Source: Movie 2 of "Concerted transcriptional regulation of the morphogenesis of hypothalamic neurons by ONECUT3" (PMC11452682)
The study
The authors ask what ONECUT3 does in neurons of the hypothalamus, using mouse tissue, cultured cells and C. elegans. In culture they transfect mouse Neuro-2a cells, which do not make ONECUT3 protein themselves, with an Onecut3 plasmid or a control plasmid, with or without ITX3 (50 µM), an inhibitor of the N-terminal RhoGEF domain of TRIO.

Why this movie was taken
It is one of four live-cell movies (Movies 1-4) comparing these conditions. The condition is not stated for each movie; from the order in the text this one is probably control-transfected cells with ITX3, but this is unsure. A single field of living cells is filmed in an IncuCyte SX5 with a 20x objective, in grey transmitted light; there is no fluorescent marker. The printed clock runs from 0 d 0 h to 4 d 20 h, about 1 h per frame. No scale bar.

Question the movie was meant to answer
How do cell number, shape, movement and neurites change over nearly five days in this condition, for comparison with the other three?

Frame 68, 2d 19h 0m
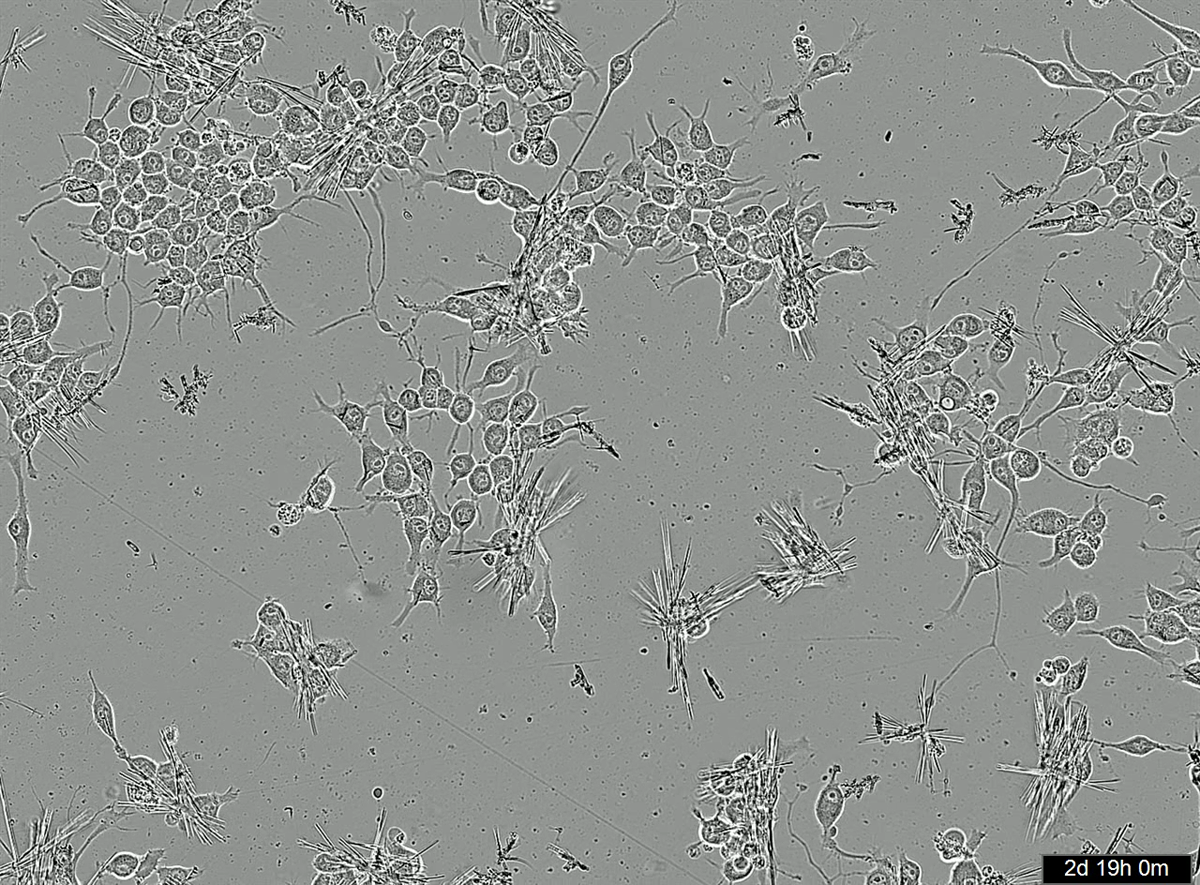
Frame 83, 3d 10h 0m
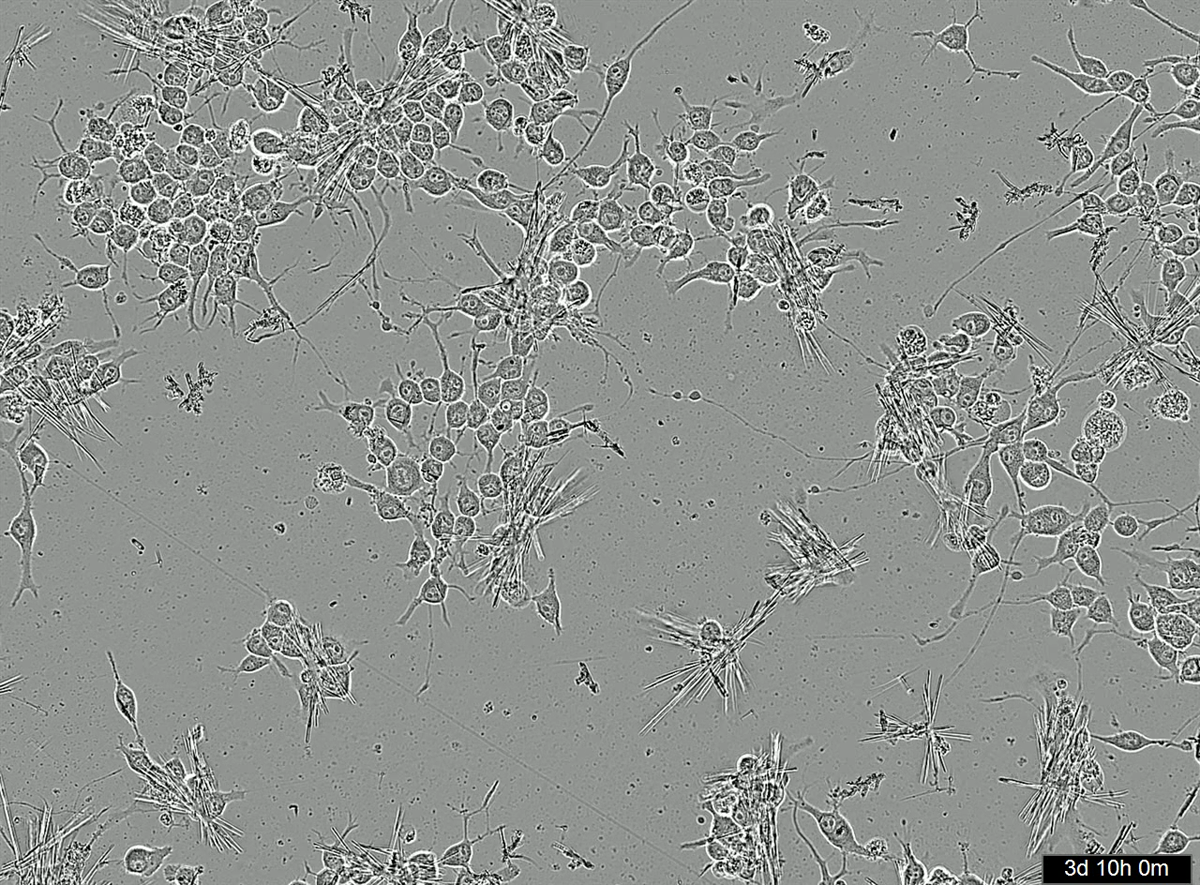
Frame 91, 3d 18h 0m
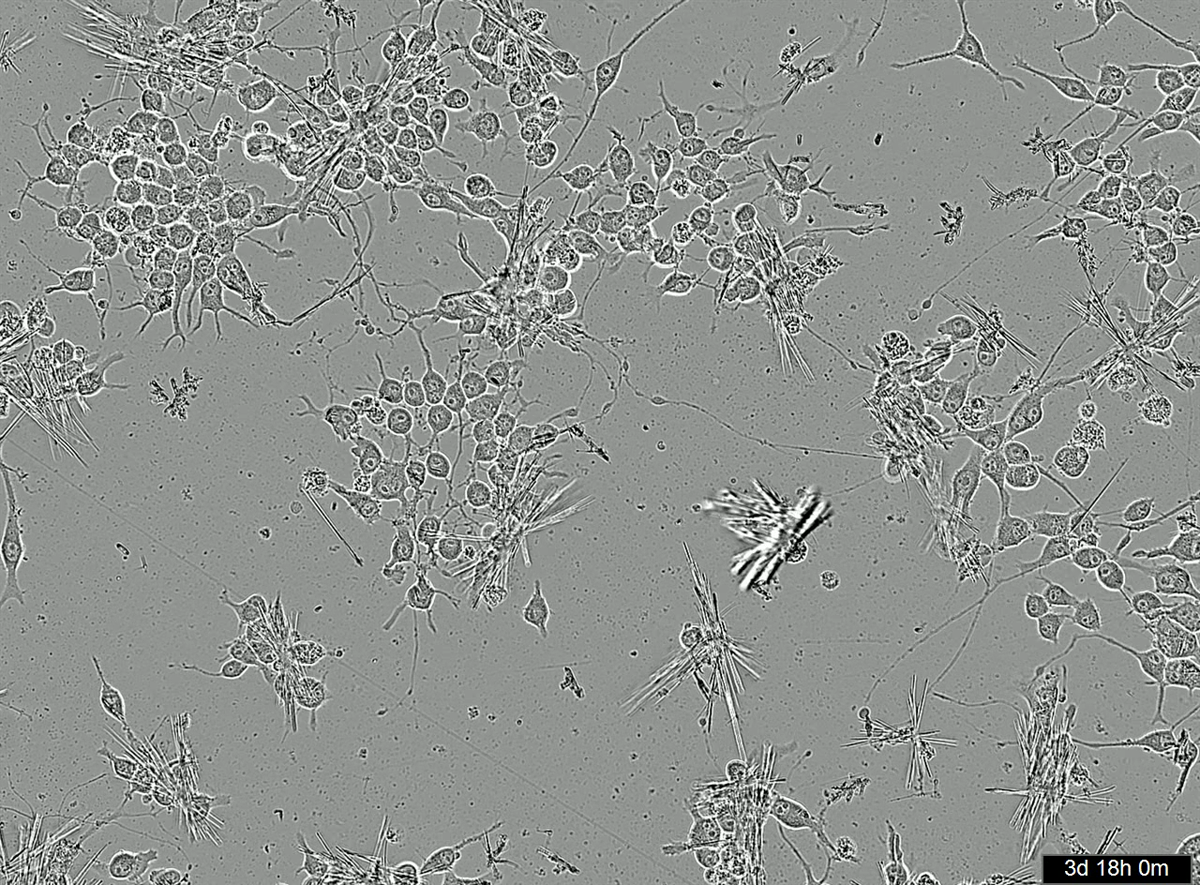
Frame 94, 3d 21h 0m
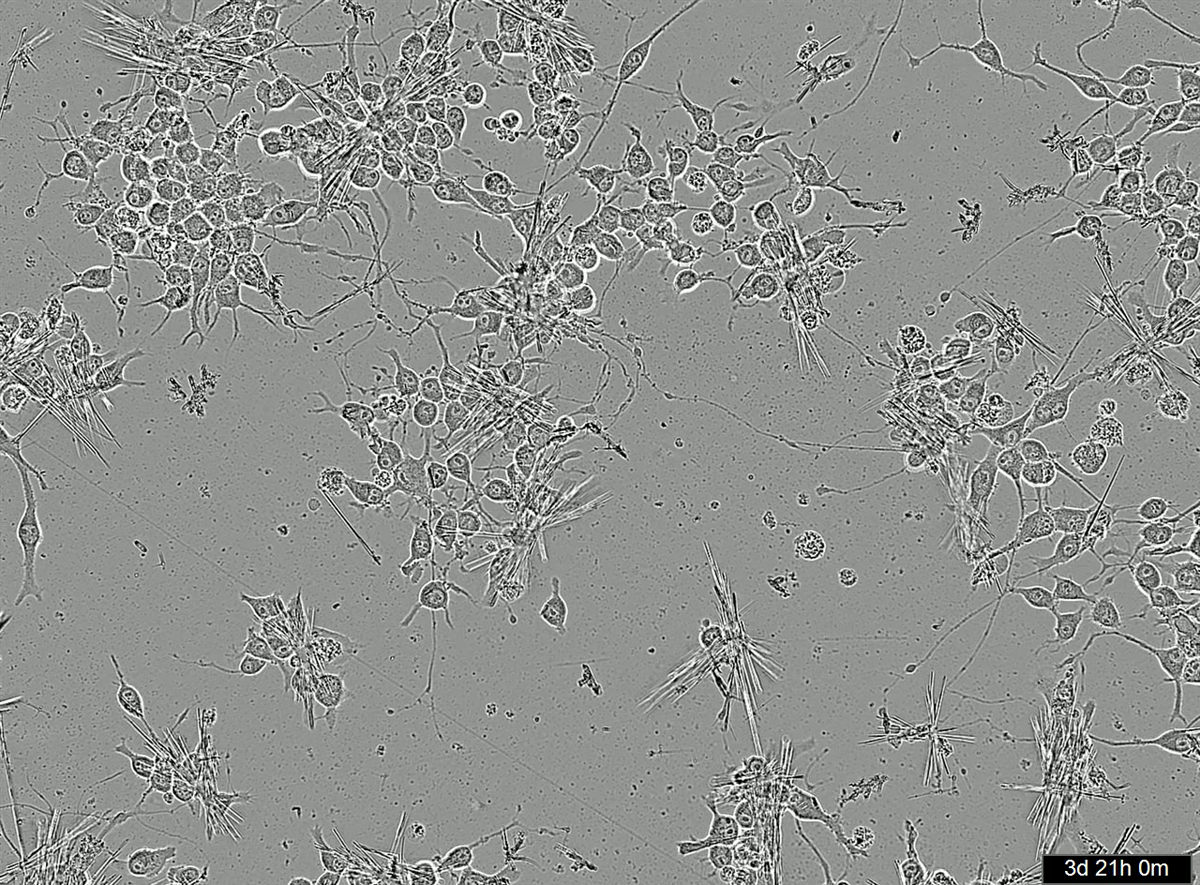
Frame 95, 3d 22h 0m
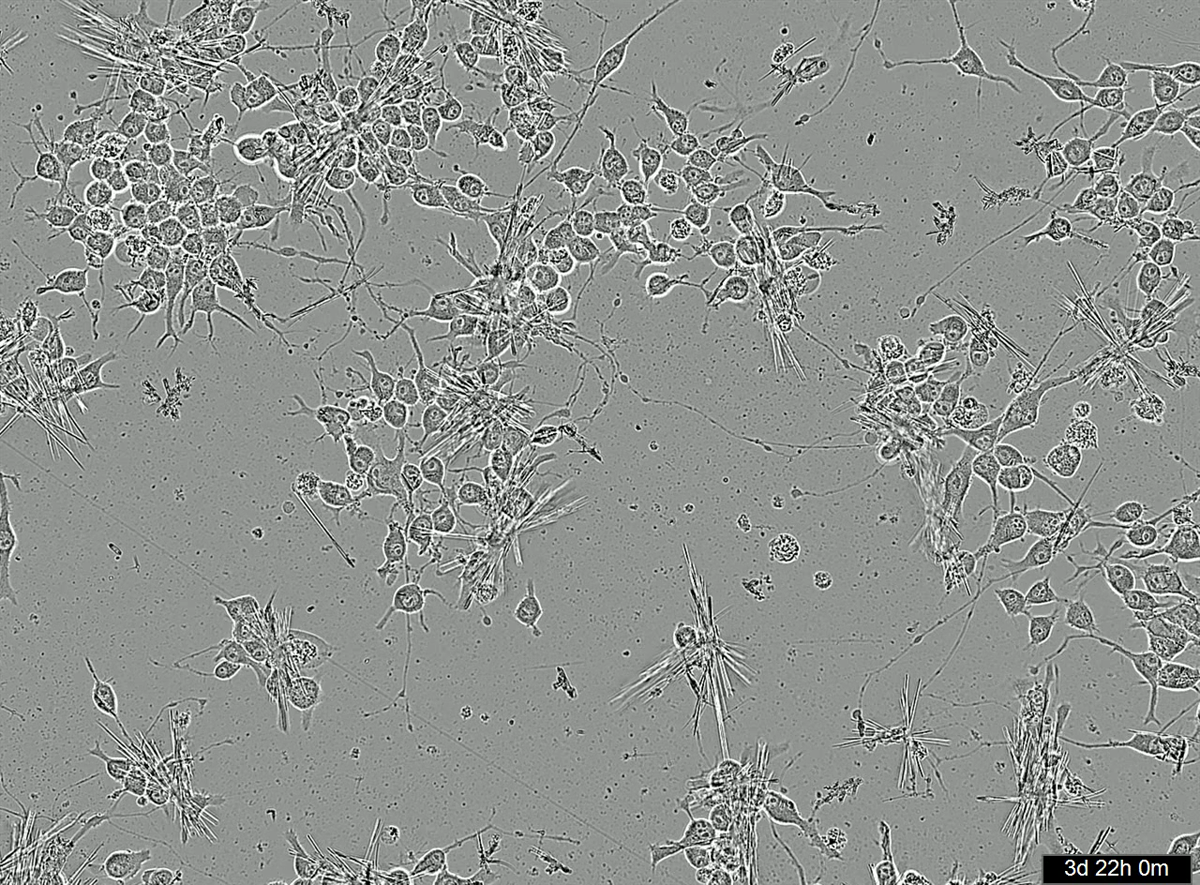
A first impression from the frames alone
Neurite outgrowth surges after more than two days under probable TRIO-GEF inhibition and is still fast on day 5. Seen: most cells bear short spikes for two days. Between 2d 14h and 2d 19h, neurites several cell diameters long appear from more than one cluster, and a new one gains about seven cell diameters between 4d 14h and 4d 20h. Both episodes run at roughly one cell diameter per hour, so initiation seems to change more than elongation capacity. Known: TRIO's N-terminal GEF domain feeds RhoG/Rac1 and ITX3 blocks it. Inference: free inhibitor falls as needles accumulate, serum depletion or crowding triggers differentiation, or another Rac activator compensates. The drug condition is itself only probable.

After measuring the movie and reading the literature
Long nerve-like processes appear late despite the inhibitor
In one field of mouse neuroblastoma cells, very probably treated with a drug meant to block outgrowth, long thin processes are rare for about 2.4 days; at least five then appear from three places within about nine hours, and one is still growing fast on day 5, but whether the drug sets this timing is untested.

What is missing comes first. There is one field per condition, no vehicle well, no fresh-drug or fresh-serum well and no TRIO or Rac readout. The cause of what follows is untested.

Neuro-2a cells put out neurites when serum is lowered, and the paper asks whether ONECUT3 boosts this through NAV2 and TRIO. This movie is probably the control-plasmid well with the TRIO inhibitor ITX3: lasting needle crystals appear only in Movies 2 and 4.

The observation holds in this field. For two days most cells carry short spikes, with a few bridges of two to three cell diameters. Between about 2d 10h and 2d 19h at least five long processes leave three places: the upper-left island, the crystal-covered bridge beside it and the right cluster. Four were timed, at 25-55 px/h while moving, one to two cell diameters per hour, with pauses. On day 5 one more tip advances about 185 px in five hours; it lengthens an older short process. An automatic index of thin curved length averages 0.4 up to 52 h and is 2.4 at 64 h, at three thresholds, although two early points reach about 1.2.

The other movies support a late start only partly. All four very probably share a plate and clock, because they jump at the same frames. The wells without lasting crystals start earlier: Movie 1 has a long neurite by 13 h and Movie 3 climbs at 32-48 h. But Movie 4, the other crystal well, is ambiguous: its early index is high and a long process is present by 1d 12h. Nor is the outgrowth here shown to be weaker than normal. Its index ends at 4.6, against a peak of 1.6 in crowded Movie 1 and an end value of 4.3 in Movie 3. Tip speed looks similar with and without crystals, but with one tip in each of Movies 3 and 4, so the idea that starting changes more than growing stays open.

The plainest account is low-serum outgrowth that starts later in this well, perhaps because of ITX3. Loss of free drug is possible: one crystal cluster had its outline about 35 h earlier, but other crystal measures kept rising. A plate event near two days, compensation and well variation also remain. A fixed density threshold does not fit.

The paper's Fig. 6e1 already plots continued rise under ITX3 in ONECUT3 cells, although the text says 'occluded'. The control-plus-ITX3 time course was not found in Figs 5, 6 or S10. This is a caution on how complete the block is, not evidence for a mechanism.

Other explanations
1. Falling free ITX3 as needles form (15%). For: crystals show compound left solution. Against: crystals by 7-11 h; one isolated cluster (n=1) near its final outline between frames 16 and 28, about 35 h earlier. On the other side, the measured area in that cluster box kept rising to 79-87 h and whole-field strong contrast rose throughout; cells and a neighbouring needle burst contribute, so continued crystallisation is not excluded.
2. Plate handling or a medium change near 1d 22h - 2d 0h (10%). For: all 4 wells shift at frames 47-49, 12-14 h before the surge; the paper's control curve has a small notch near 2 d. Against: Movie 3 began rising before it; no visible wash at frames 45-50; none described.
3. Compensation by another Rac activator (5-10%). For: fast growth while drug is nominally present. Against: nothing specific; untested.
4. Well or field variation, or an unknown cause (15%). One field per condition; the late onset is clear in none of the other three.
5. Crowding at a fixed density (under 5%). Against: at onset about 390,000 px of cell area here and 250,000-270,000 in Movie 3, while Movie 1 passes 390,000 px near 23 h. Serum use over time is not excluded by this and belongs to the best guess.
6. Needles mistaken for neurites: excluded for the 5 timed processes, which curve, branch or carry a moving tip; not excluded for every piece of the index.

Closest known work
PMC11452682 (source, opened) is nearest: same experiment, plots the continued rise under ITX3 with OC3. What is left as new is only the late, clustered start in one probable control-plus-ITX3 field, an arm not plotted in the figures examined. PMC6282191 (opened in passages): 0.1% serum alone gives moderate Neuro-2a neurites at 24 h; same cells and cue, but stronger serum cut, no inhibitor, no multi-day timing. Abstract only: PMC6712479, N2a differentiation with serum below 2.5% for 24 h, no inhibitor; PMC7589331, ROCK inhibitor promotes PC12 neurites; PMC3253119, TRIO N-terminal domain drives Rac1-dependent spreading. Searches returned no paper on late outgrowth under ITX3; the original ITX3 paper was not among the results, so absence is weak evidence.

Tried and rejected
A first skeleton method filled the spaces between cells and hid neurites; discarded. A second counted needles and debris; straight pieces were removed, and short pieces had to touch a cell area. Movie 4's early baseline shows needles are not fully removed. Image jumps were checked as a cause and rejected. The crystal contrast and cluster-area measures are contaminated by cells and neighbouring needles, and anchor matching was poor before frame 24. Neurites were not counted per living cell because crystals hide cells. An earlier draft called the outgrowth weaker than normal; dropped, because it holds only against Movie 3's peak and not against Movie 1.

